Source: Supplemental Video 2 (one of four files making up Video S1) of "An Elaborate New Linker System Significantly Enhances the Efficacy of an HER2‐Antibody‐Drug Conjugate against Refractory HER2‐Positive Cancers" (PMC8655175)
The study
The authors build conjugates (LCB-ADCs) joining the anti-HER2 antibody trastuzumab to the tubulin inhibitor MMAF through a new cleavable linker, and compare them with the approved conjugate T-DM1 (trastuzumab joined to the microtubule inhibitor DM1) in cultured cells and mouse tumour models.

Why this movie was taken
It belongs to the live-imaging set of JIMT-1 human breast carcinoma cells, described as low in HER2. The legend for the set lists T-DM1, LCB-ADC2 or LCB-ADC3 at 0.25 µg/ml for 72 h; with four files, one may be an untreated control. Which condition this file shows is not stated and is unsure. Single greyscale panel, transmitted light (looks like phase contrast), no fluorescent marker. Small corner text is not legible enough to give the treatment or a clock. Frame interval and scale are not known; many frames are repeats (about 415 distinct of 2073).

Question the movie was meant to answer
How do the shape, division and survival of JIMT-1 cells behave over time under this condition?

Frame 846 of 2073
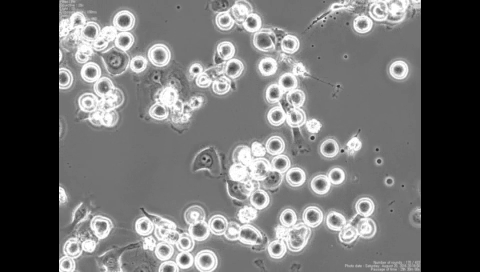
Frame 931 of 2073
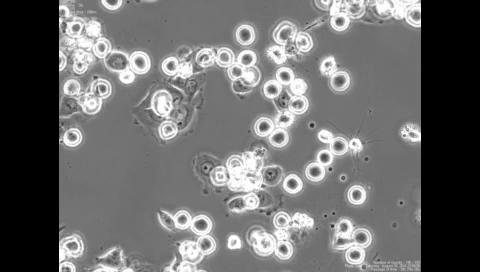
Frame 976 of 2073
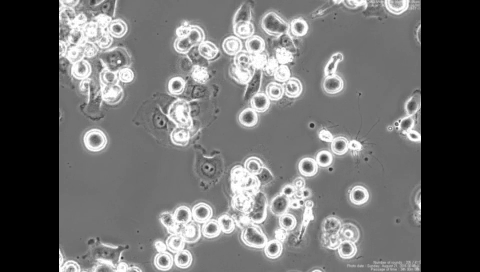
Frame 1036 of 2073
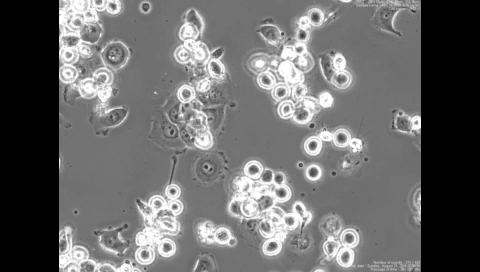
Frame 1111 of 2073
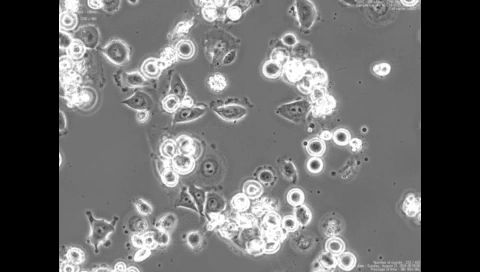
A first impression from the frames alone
Knobbly, apparently dying round cells resolve into several small bodies that re-spread with nuclei. Seen in the continuous notes: round cells bleb, give two or more small smooth bodies that stay round for an hour or more, then flatten into small nucleated cells. Known: microtubule poisons can cause multipolar division. Inference: blebbing here sometimes marks delayed abnormal cytokinesis rather than apoptosis, so scoring death by blebbing would overcount it, and a small lineage of likely aneuploid cells survives at least for hours.

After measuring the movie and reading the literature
Bubbling arrested cells split, flatten, and live on
A few long-rounded breast cancer cells that bubble as if dying instead split into two or more small round bodies, at least some of which flatten into cells with nuclei and can last half a day.

Limits first. There is no DNA, spindle or caspase marker, no label saying which drug was used, and no usable count of how often this happens. What follows rests on five clear cells, chosen because they show it: two in this movie and three in another.

Many cells here round up and stay round for hours; detected large round cells peak near 28 per field, against about 5 at most in the two growing movies. The question is whether some that then turn knobbly are dying or dividing.

Right of the central pile, a round cell sits nearly still for at least 3.5 hours. At frame 957 it blebs and lobes, and by frames 1001-1021 three smooth bodies are seen. Two flatten where they sit, show a nucleus with a nucleolus, and are followed for about 12 hours. The third is lost in the pile. Nearby debris makes the number three less certain, and a volume comparison was inconclusive. In the upper-left island, another round cell blebs for about 40 minutes and forms two bodies, and both become flat nucleated cells. A third cell there is too crowded to judge.

The other arrest movie has three more, one of them a mother round for about 11 hours that gives two unequal, lasting cells. One small body there stayed round. In the growing movies, one ordinary division runs furrow, blebs, two bodies, spread cells within an hour, and one large cell makes three spreading cells. Blebbing at division and three-way splitting are therefore not special to the arrest movies; long rounding beforehand was seen only there, in five cells against two.

Against a general reading, at least two other blebbing cells stayed knobbly for one to three hours. So blebbing can mean either fate, and the claimed overcount of death has no size.

The best explanation for the clear cells is late, disordered cytokinesis. Splitting and re-spreading are seen; a mitotic state, DNA in every body, spindle shape, drug cause and aneuploidy are not tested.

The paper cites the movies only for arrest and death. Figure 3b shows G2/M falling by 48 h, compatible with exit from arrest; Figure 4 shows disrupted tubulin; the supplement adds only a legend. Division after arrest and unequal division are listed fates under microtubule drugs (PMC9520339), blebbing at mitotic exit is described (PMC4444126), and viable tripolar daughters are known (PMC13325660). This is a new case of a known kind.

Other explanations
1. Apoptosis, with hidden neighbours supplying the flat cells. Against: Video 3 case b is isolated on open background, and event 2 bodies flatten where they sat. For: crowding, which leaves it open for the third main-movie cell. About 0.05 for the clear cases.
2. Non-apoptotic blebbing that pinches off pieces, some without DNA. For: case c has a body that stays round; no chromatin marker. Against: nucleated products in all five cases. About 0.08 as the main account.
3. Spontaneous tripolar division of an unstable line. For: one such division in a growing movie. Against as full account: it lacks the hours of rounding. It competes as the cause of three-way splitting and cannot be excluded.
4. Drift, repeated or spliced frames: rejected. About 0.01.

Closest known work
Nearest, PMC9520339 (opened in part): time-lapse of cells in nocodazole, Taxol and vinorelbine; lists unequal division and division after mitotic arrest as known abnormal outcomes. Same: late, unequal division and survival. Differs: free drugs, other cells, no blebbing sequence in the passages read.
PMC4444126 (opened in part): blebbing at metaphase exit under alternating fields, with furrow regression and, in a few cells, division; sham cells bleb less. Differs: no spindle poison or hours-long arrest.
PMC3219209 (opened in part): T-DM1 raises aberrant mitoses and giant multinucleated cells in JIMT-1 xenografts; fixed tissue.
PMC13325660 (opened in part): spontaneous tripolar mitosis with viable, clone-forming daughters; no drug arrest.
PMC7207167 (opened in part): anti-HER3 MMAF conjugate, abnormal spindles and mitotic catastrophe.
PMC6721694 (abstract only): multipolar divisions after heat.
Left as new: only the live sequence (long rounding, blebbing, several re-spreading bodies) in JIMT-1 in movies that are probably conjugate-treated.

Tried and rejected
Volume balance between mother and bodies: inconclusive, body sums 275-566 against 244-512 px3. Small-body count: recall too poor. Blebbing detector for the share that divide versus die: mostly false hits; real ones include cells that stay knobbly. Back-tracking of the event 1 mother: lost in crowding. Three-way splitting as drug-specific: rejected, seen once in a growing movie. Which drug each file shows: not readable. Tests needing DNA, spindle or caspase markers: cannot be run.

